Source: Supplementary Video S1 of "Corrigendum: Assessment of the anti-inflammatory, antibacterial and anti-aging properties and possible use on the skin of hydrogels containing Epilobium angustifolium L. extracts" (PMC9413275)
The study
The authors make hydrogels containing dry ethanol, isopropanol or water extracts of the plant Epilobium angustifolium and test them for possible use on skin, including skin penetration and wound healing.

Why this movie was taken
It appears to be the control of a wound-healing assay in cultured cells, for comparison with three movies labelled with the hydrogels (HEa-iPrOH, HEa-EtOH, HEa-WA). The available text does not give the cell type, how the gap was made, or exactly what the control received. Single panel, greyscale transmitted light, no fluorescent marker. The first frame shows a cell-free strip between two cell-covered areas. The printed clock runs from 2022.01.27 15:25:35 to 2022.01.28 03:25:33, about 12 h; with about 47 distinct images, the interval is roughly 15 min (estimated). Scale bar 500 µm.

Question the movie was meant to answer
Without extract-containing hydrogel, what do the cells bordering the gap do over time, and does the gap change?

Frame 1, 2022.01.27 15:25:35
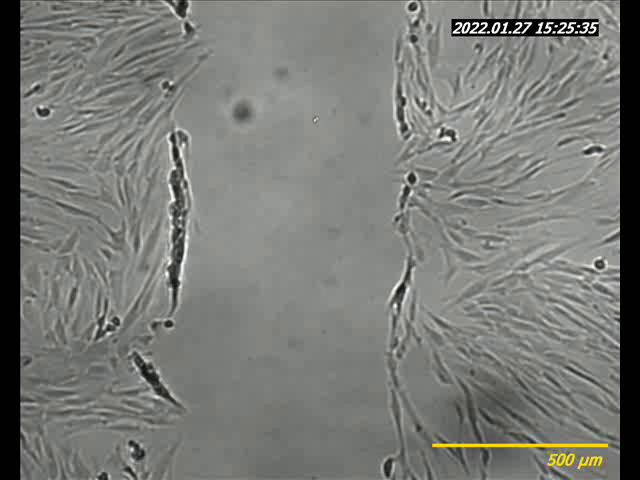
These cells look like fibroblasts: long, bipolar spindles packed side by side into locally parallel streams, probably skin-derived given the study's aim, although the cell type is not stated. In wounded fibroblast cultures generally, loss of neighbours on one side frees border cells to polarise. Rac-driven actin polymerisation extends a lamellipodium into the space, new integrin adhesions grip the substrate, and myosin II contraction pulls the body and tail along. Fibroblasts hold each other more loosely than epithelial cells, so they often cross a gap as individuals or streams rather than as a sheet. This control asks how far that response goes without extract. Over 12 h, migration should contribute more than division, since a typical cell cycle takes about a day.

At this point the gap, roughly 600 µm wide, has no spread cells inside it, and few protrusions reach past its borders. Both margins carry thick, dark, refractile strands, probably cells and matrix peeled up and rolled together when the gap was made, which would fit a scratch, though a removed insert could also leave a ridge. Behind them the cells remain spread and attached, many on one side pointing toward the gap. The few compact round cells could be dying, detached or dividing; one frame cannot tell.

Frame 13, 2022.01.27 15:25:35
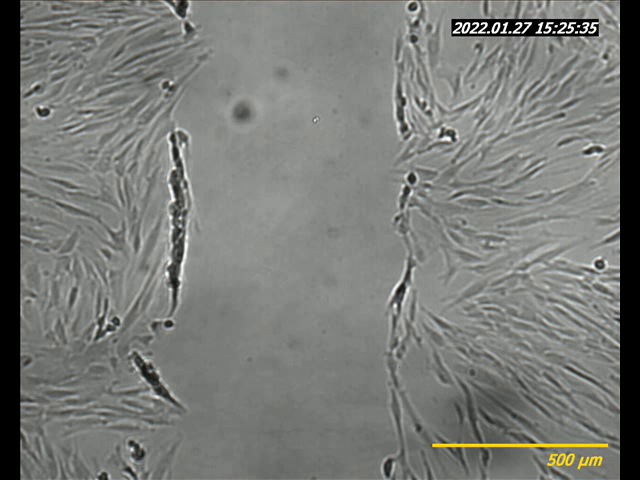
The cells have had no time to respond: the clock still reads 15:25:35, and both margins, the strands along them and the compact round cells match the previous view. This is the same recorded moment held on screen, so the lack of movement says nothing about whether the cells are quiescent, delayed or unable to migrate. The slightly crisper texture comes from video compression, not from cells spreading.

The starting state therefore stands: an open gap of about 600 µm with no spread cells inside. In other work, fibroblasts often migrate at around 10 to 30 µm per hour. If these cells do the same, each margin might advance roughly 100 to 350 µm in 12 h, so anything from partial narrowing to near closure would be plausible. The dark strands may locally hinder the cells behind them, but only later time points can test that.

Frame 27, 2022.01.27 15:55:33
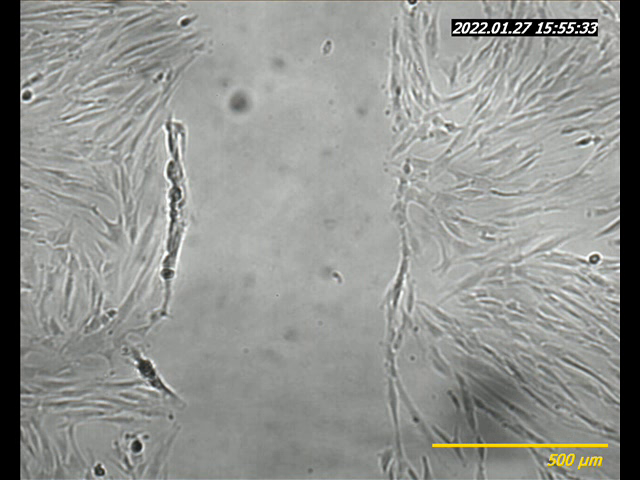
The cells are still recovering from the making of the gap rather than crossing it. After 30 min the opening remains close to 600 µm, with no spread cell inside. The few small compact bodies now in it look like loose cells or fragments, not migrants. The whole field moved slightly together, so that shift is not migration.

The margins did change. On one side the thick dark strands have thinned and paled, and the border now reads as slender, flatter spindles. On the other, the long strand persists but has become beaded, resolving into rounded bodies, which supports the idea that it contains rolled-up cells. Probably some damaged-edge cells are re-forming integrin adhesions and respreading while others stay retracted or die; a small focus change may exaggerate the paling, but compact round cells remain dark.

Behind the edge, the streams keep their orientation. Border cells may already be polarising, but no clear lamellipodial advance is visible yet.

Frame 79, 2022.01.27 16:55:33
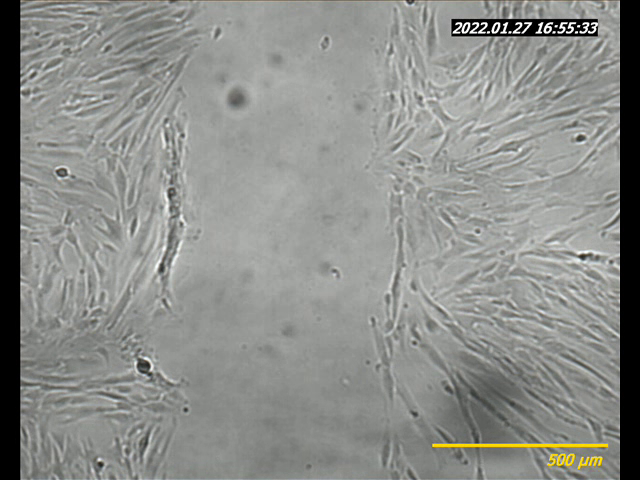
The border cells have begun to polarise into the gap, though the margin as a whole has barely advanced. On the side opposite the long strand, a slender spindle and a fine process now reach a few tens of micrometres into open substrate, more than the slight common drift. These are probably actin-driven protrusions testing for adhesion; most cell bodies have yet to follow, so the opening is still roughly 550 to 600 µm wide.

Cleanup of the damaged edge continues. The long strand becomes thinner, paler and granular, and the dark clump below it shrinks to one compact round body with small fragments beside it. Some cells may be respreading while others bleb and die, but no death marker settles this. Within the layers, two compact bodies have given way to longer shapes, consistent with reattachment, while another round body is now visible elsewhere; it could be a cell entering mitosis, detaching, or loose. No division is resolved.

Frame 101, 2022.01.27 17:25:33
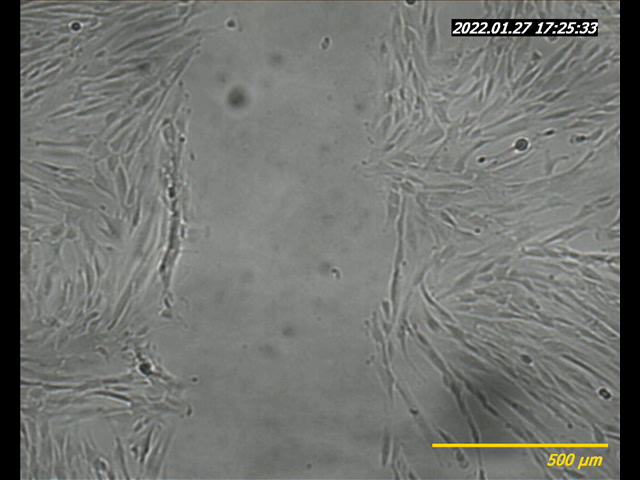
The border cells keep probing the gap, but the margins gain only tens of micrometres. Opposite the long strand, spindles near the earlier leading process now lie across the margin, and their tips reach about 20 µm further. Short processes fringe the border below. This fits protrusions gaining adhesion before most cell bodies follow; the opening is still roughly 550 µm wide. Most loose bodies inside it stay put, but one compact, bright-rimmed body just off the upper strand-side layer has moved about 45 µm in 30 min, so it is probably a live, weakly attached cell, either crawling or being carried.

Deeper in the opposite layer, a spindle with a thickened middle has given way to a smooth, round, bright-haloed cell about 30 µm across, on the same axis. Mitotic rounding is likely, as adhesions disassemble and cortical tension rises, but detachment or a loose cell settling there remain possible. A paired body nearer the far edge could be a dividing cell, though its history is unclear.

Damaged-edge material keeps dispersing: the compact body below the strand loses its round outline, and a dark clump within the opposite layer now resolves into slender shapes, consistent with respreading.

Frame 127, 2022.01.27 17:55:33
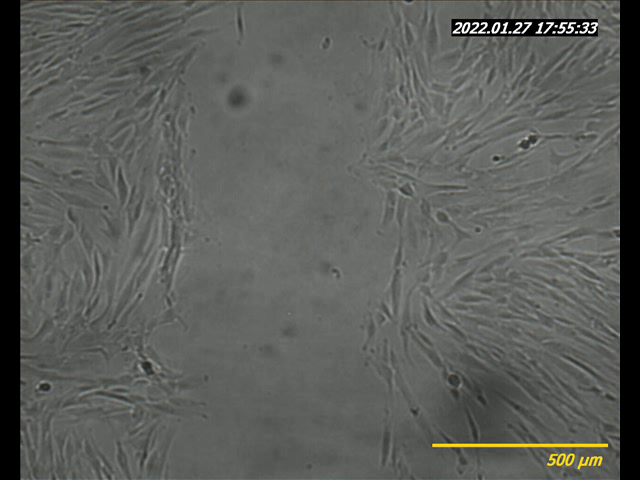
Division now contributes alongside migration. The round cell deep in the layer opposite the strand has become two touching, compact bodies within 30 min, as expected of mitotic rounding followed by cytokinesis; this strengthens the earlier mitosis reading, though neither daughter has respread. Another smooth, round, bright-rimmed cell has appeared among the spindles lower in that layer and may be entering mitosis too.

At the gap, cells on both sides are extending. Processes on the strand side, below the strand, reach about 30 to 50 µm further, and the leading tip opposite gains roughly 20 µm, while most loose bodies between them stay put, so this is not drift. Most cell bodies still lag, leaving the gap about 550 µm wide along most of its length and about 450 µm between the leading tip and the strand. The compact body that was moving off the upper strand-side layer is now an isolated spindle about 100 µm long. It was already in the gap and mobile while compact, so it has attached and spread there; its origin in that layer is only probable.

The strand has lost its dark beads, leaving flatter outlines and a granular patch, consistent with respreading, clearance of debris, or both.

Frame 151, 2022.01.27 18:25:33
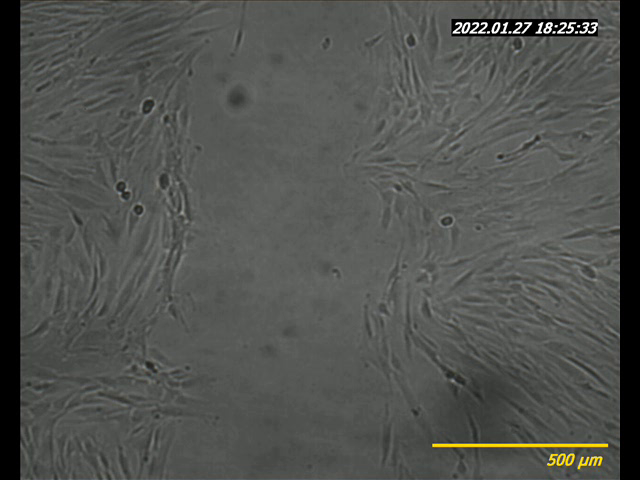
The division wave has broadened. Opposite the strand, the two touching daughters have become slender bodies along the stream, so adhesion and respreading took about 30 min; this makes detachment or death unlikely for that cell. The round cell lower in that layer is now a tight, irregular pair, probably just past cytokinesis, and a tapered cell nearer the margin has rounded.

The strand side has joined in: where two dark spindles lay, there is now a touching pair, likely daughters, and a separate round cell, with an oval one above. Several cells were probably already in G2 when the gap was made, since three hours is too short to go from quiescence to mitosis. Handling may have briefly delayed them, though that is a guess.

Migration continues modestly. The lower strand-side process gains about 30 µm, the opposite tip 10 to 15 µm. The isolated spindle travels about 40 µm along the gap, trailing a long tail, so it is motile but not helping closure directly. The strand's granular patch now resolves into slender spindles beside an oval cell.

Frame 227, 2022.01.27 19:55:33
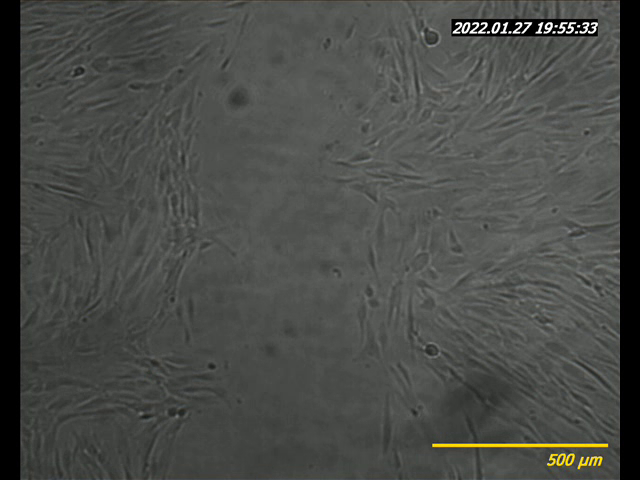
The margins are now moving cell by cell, with bodies following the protrusions. The strand has fanned out into parallel spindles, strengthening the case that most of its cells survived and respread. One cell at its lower end has turned into the gap, its process extending about 100 µm beyond the local edge. Below, the cell behind the longest process had rounded by 19:25 and its process was gone, as expected when a cell dismantles its adhesions for mitosis; neighbours have since passed its old tip by roughly 35 µm. Opposite, the leading tip gained about 40 µm with spindles lined up behind, leaving roughly 380 µm between margins at the narrowest and over 450 µm elsewhere. Uneven progress suits loosely coupled fibroblasts. The isolated spindle moved about 85 µm, still mainly along the gap.

Mitosis continues: the earlier rounded cells have flattened back into the layers, while the cell that lost its process became a touching pair within 30 min. A second cell that rounded beside it is now a dark, elongated body, perhaps dividing or respreading. Division thus adds cells near the gap but also takes a leader out of the advance for a while; the advance itself still comes from spreading and crawling.

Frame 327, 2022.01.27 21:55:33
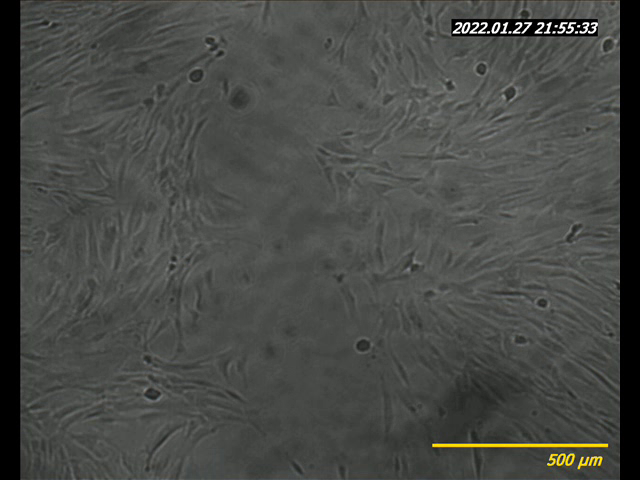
The fibroblasts keep crawling while division peaks so far. Opposite the former strand, the leading cluster gains roughly 40 µm in two hours; the lower strand-side cells and processes gain about 50 to 90 µm. The opening is now about 250 to 300 µm at its narrowest and up to 400 µm elsewhere. Cultured human dermal fibroblasts elsewhere closed wounds at about 18 to 21 µm per hour over similar times [PMC7529912], so this speed is ordinary.

About ten cells are rounded or paired, scattered through both layers. One rounded border-layer cell became two within 30 min, and deeper in the same layer another is now splitting. At 20:55 cells within the former strand were also round or paired, and by 21:55 the round one had flattened, so this part of the margin holds living, probably dividing cells. Because mitoses are not confined to the edge, released contact inhibition there is an unlikely cause; a cycling culture, perhaps partly synchronised by handling or fresh medium, fits better. Some round cells may still be detached or dying.

Division also interrupts migration: a spindle at the front has rounded in place, probably dismantling its adhesions for mitosis. Conversely, a compact cell among the strand-side processes spread into a spindle, either reattaching or leaving mitosis.

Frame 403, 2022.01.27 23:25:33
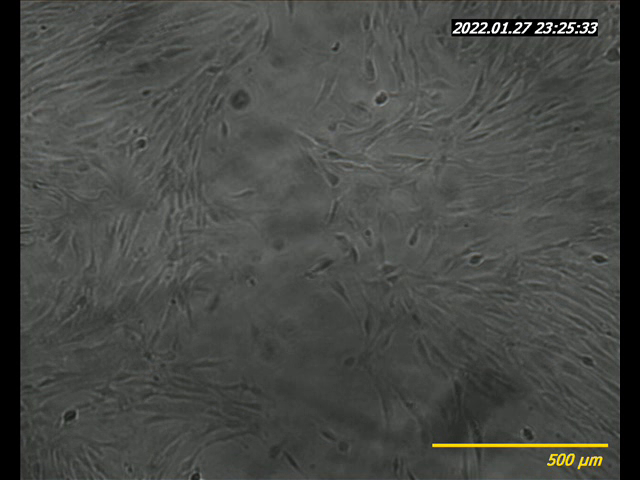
The dividing fibroblasts are completing cytokinesis and returning to the migrating population. The rounded front cell became a compact pair by 22:25, and two slender spindles lay there by 22:55; this confirms mitosis and shows that division only briefly interrupts migration. A strand-side border cell and several cells high in the opposite layer followed a similar round-to-paired-to-elongated course, so many of the earlier round cells were dividing rather than dying. Rounding then eased, but new round cells at 23:25 show that division continues.

The advance is now led by loosely connected cells. Opposite the former strand, the leading process gains about 40 µm, and spindles beneath it spread into the gap. A few slender cells lie ahead of the strand-side layer, leaving roughly 150 to 200 µm between the foremost cells, though 250 to 350 µm elsewhere. The strand-side layer behaves differently along its length. High in the field, where its spindles point obliquely into the gap, the stream lengthens by roughly 70 to 100 µm and meets a spindle that entered from beyond the field. Alongside the upper half of the former strand, where cells lie along the edge, the margin does not measurably move; contact guidance by aligned neighbours probably directs their crawling along the gap instead of across it.

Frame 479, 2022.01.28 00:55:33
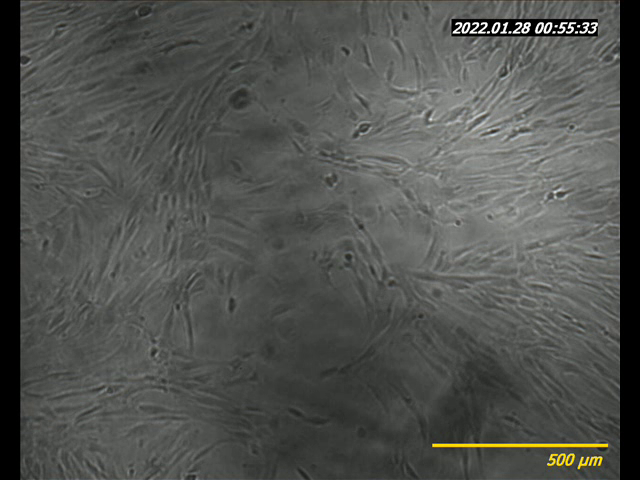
Mitosis has temporarily stalled the front opposite the former strand. By 23:55 at least three of its leading spindles had rounded together, probably releasing most of their adhesions to divide. By 00:55 slender bodies lie along the same axis, but the foremost tip has gained essentially nothing. One compact pair just beneath them has not respread after 30 min, so it may be slow or damaged. Deeper in that layer, two rounded cells split by 23:55 and were spindles by 00:25, and another is now a pair, so the earlier easing of division was only a lull.

Elsewhere crawling continues. Lower on this margin a slender spindle now reaches obliquely into the gap, while mid-gap several strand-side spindles lie across it, leaving roughly 120 to 150 µm between the foremost cells there but over 200 µm lower down. A spindle at the front has become a granular cluster, perhaps a dying cell, though no marker settles this.

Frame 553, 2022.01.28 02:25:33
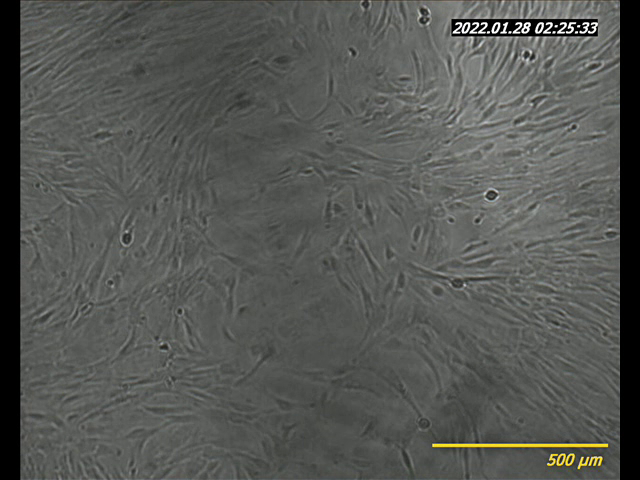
The two fronts are becoming loosely linked through individual cells, although the opening has not filled. High in the gap, a branched cell and a long curved process now nearly bridge it. Lower down, a strand-side spindle reaches obliquely toward a fine process opposite, leaving perhaps 50 to 100 µm between tips; pockets about 200 to 250 µm wide remain open elsewhere, holding at most single small cells. The lighting became more even, so some faint cells may only be newly visible. Where tips touch, fibroblasts in other work often collapse protrusions and turn [PMC4761371], but no such response is resolved here.

Division continues among front cells: one rounded at 01:55 and is two short, diverging bodies by 02:25. The lower tip of a gap spindle has rounded, probably entering mitosis. Deeper, the earlier pair elongated by 01:25, while new round or paired cells appear in both layers. The slow pair beneath the leading spindles also elongated, and part of the granular cluster now looks spindle-shaped, which weakens the suggestions of damage and death.

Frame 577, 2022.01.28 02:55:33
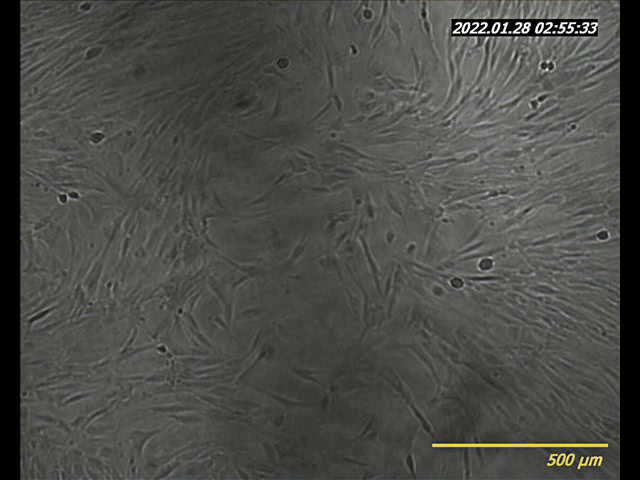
The fibroblasts are remodelling their contacts across the gap rather than steadily closing it. High in the opening, the curved process has withdrawn, leaving separate spindles, while an oval cell a little above it has rounded, probably for mitosis. Retraction after contact, as in contact inhibition of locomotion, could explain the lost bridge, but so could ordinary protrusion turnover. Lower down, short spindles have replaced the fine process opposite the oblique strand-side cell, yet a pocket about 200 to 250 µm wide stays open above them.

Division is brisk again. Fresh pairs appear in both layers, and several other cells have newly rounded, while the bright round cell deep opposite the former strand has given way to slender shapes. The round tip in the lower gap has become part of a long spindle without a visible pair. This weakens my mitosis reading, although end-to-end daughters remain possible.

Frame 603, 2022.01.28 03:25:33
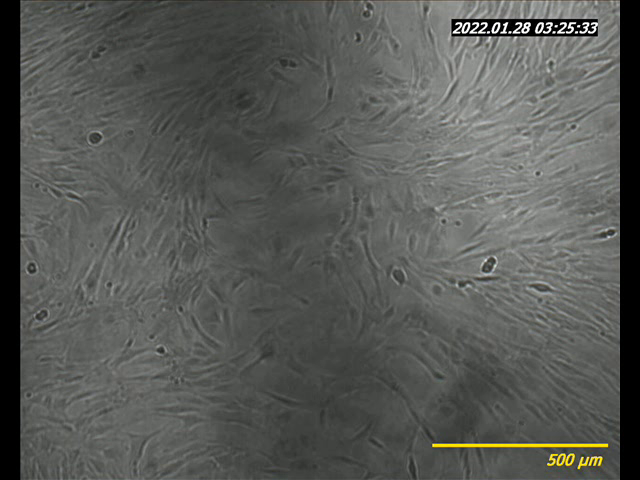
Several fibroblasts that were rounded half an hour ago are now dividing, which confirms those mitosis readings. The oval cell high in the gap is a short pair, and opposite the former strand one round cell is pinching in two while others have become paired. Earlier pairs in both layers have flattened toward spindles. A fresh round cell at the front opposite the strand shows that the cycling continues, while a strand-side cell high in its layer stays round.

Crawling adds little over this interval: one strand-side spindle now reaches into the middle of the gap, but open pockets about 200 µm wide remain.

After 12 h without extract, the roughly 600 µm gap is narrowed and sparsely populated, not closed; the typical open width is about 150 µm. Averaged over both fronts that is close to 18 µm per hour each, similar to cultured human dermal fibroblasts elsewhere [PMC7529912], but the work was not shared evenly. The leading cluster opposite the former strand gained roughly 300 µm, while the margin beside the upper half of the strand gained only about 50 µm. Migration probably did most of this, while division supplied cells and briefly paused some leaders.

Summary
The cells are fibroblast-like spindles that crawl individually or in loose streams. The newly made gap probably let border cells polarise, with actin-driven protrusions gaining adhesion before their bodies followed. At 15:25 the gap was about 600 µm wide, and its margins carried dark, refractile strands. Over the first 1.5 h those strands thinned and broke up while the gap hardly changed. By 19:55 the longest had fanned into parallel spindles, so many of its cells apparently survived and respread. Processes reached into the gap from 16:55, steady narrowing followed from about 18:00, and by 19:55 cell bodies had followed, leaving about 380 µm at the narrowest point.

Division joined in from about 17:55, when a rounded cell became two, and was frequent in both layers around 21:55. Front cells that rounded withdrew their processes, paused, then elongated again. By 00:55 foremost cells stood about 120 to 150 µm apart in places. Narrowing seemed to slow after about 23:25, although late lighting makes this less certain. Tips nearly met at 02:25, then one process withdrew. At 03:25 scattered spindles occupied the gap, cells were still dividing, and pockets about 200 µm wide remained open.

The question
Without extract-containing hydrogel, border cells respread, extend processes and crawl into the gap, which narrows unevenly and becomes sparsely populated but does not fully close in 12 h. The frames at 15:25, 19:55, 00:55 and 03:25 show this. The typical open width fell from about 570 to about 150 µm, or roughly 18 µm per hour per front, within the range reported for human dermal fibroblasts [PMC7529912]. That average hides a leading cluster that gained about 300 µm and a stretch beside the former strand that gained about 50 µm. Division added cells, but its share was not measured.

The movie answers the question clearly for the direction of change and partly for its size, because uneven lighting blurs late margins and only one field is shown. It cannot say whether the hydrogels speed or slow closure, and cell type and control treatment remain unknown. The three companion films begin with narrower gaps, about 440 to 480 µm, so how closed they look at 12 h cannot be compared directly with this one.

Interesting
First, cells in the damaged strand seem to return as spindles (15:25 to 19:55), and cells there rounded and paired at 20:55, as in division. Damaged edges may therefore supply living cells instead of only debris. I am moderately confident, since cells from behind could have replaced them. Labelling edge cells, with a death dye, would test this.

Second, divisions occur throughout both layers, not just at the edge. This suggests a cycling culture, perhaps partly synchronised by handling or fresh medium. I am confident of the divisions but unsure of the cause. A FUCCI reporter and an unwounded control would separate these possibilities. Blocking division would test its share in closure, but mitomycin C also cut the measured migration rate of dermal fibroblasts in other work [PMC7529912], so single-cell speeds would have to be tracked alongside.

Third, the margin beside the upper half of the former strand, whose cells lie along the edge, barely advanced after 19:55, while an obliquely pointing stream just above it gained about 70 to 100 µm between 21:55 and 23:25. Local alignment may set closure speed through contact guidance, but this is tentative because the strand lay there too. Tracking cells from margins patterned parallel or perpendicular to the gap, without damage, would test it.

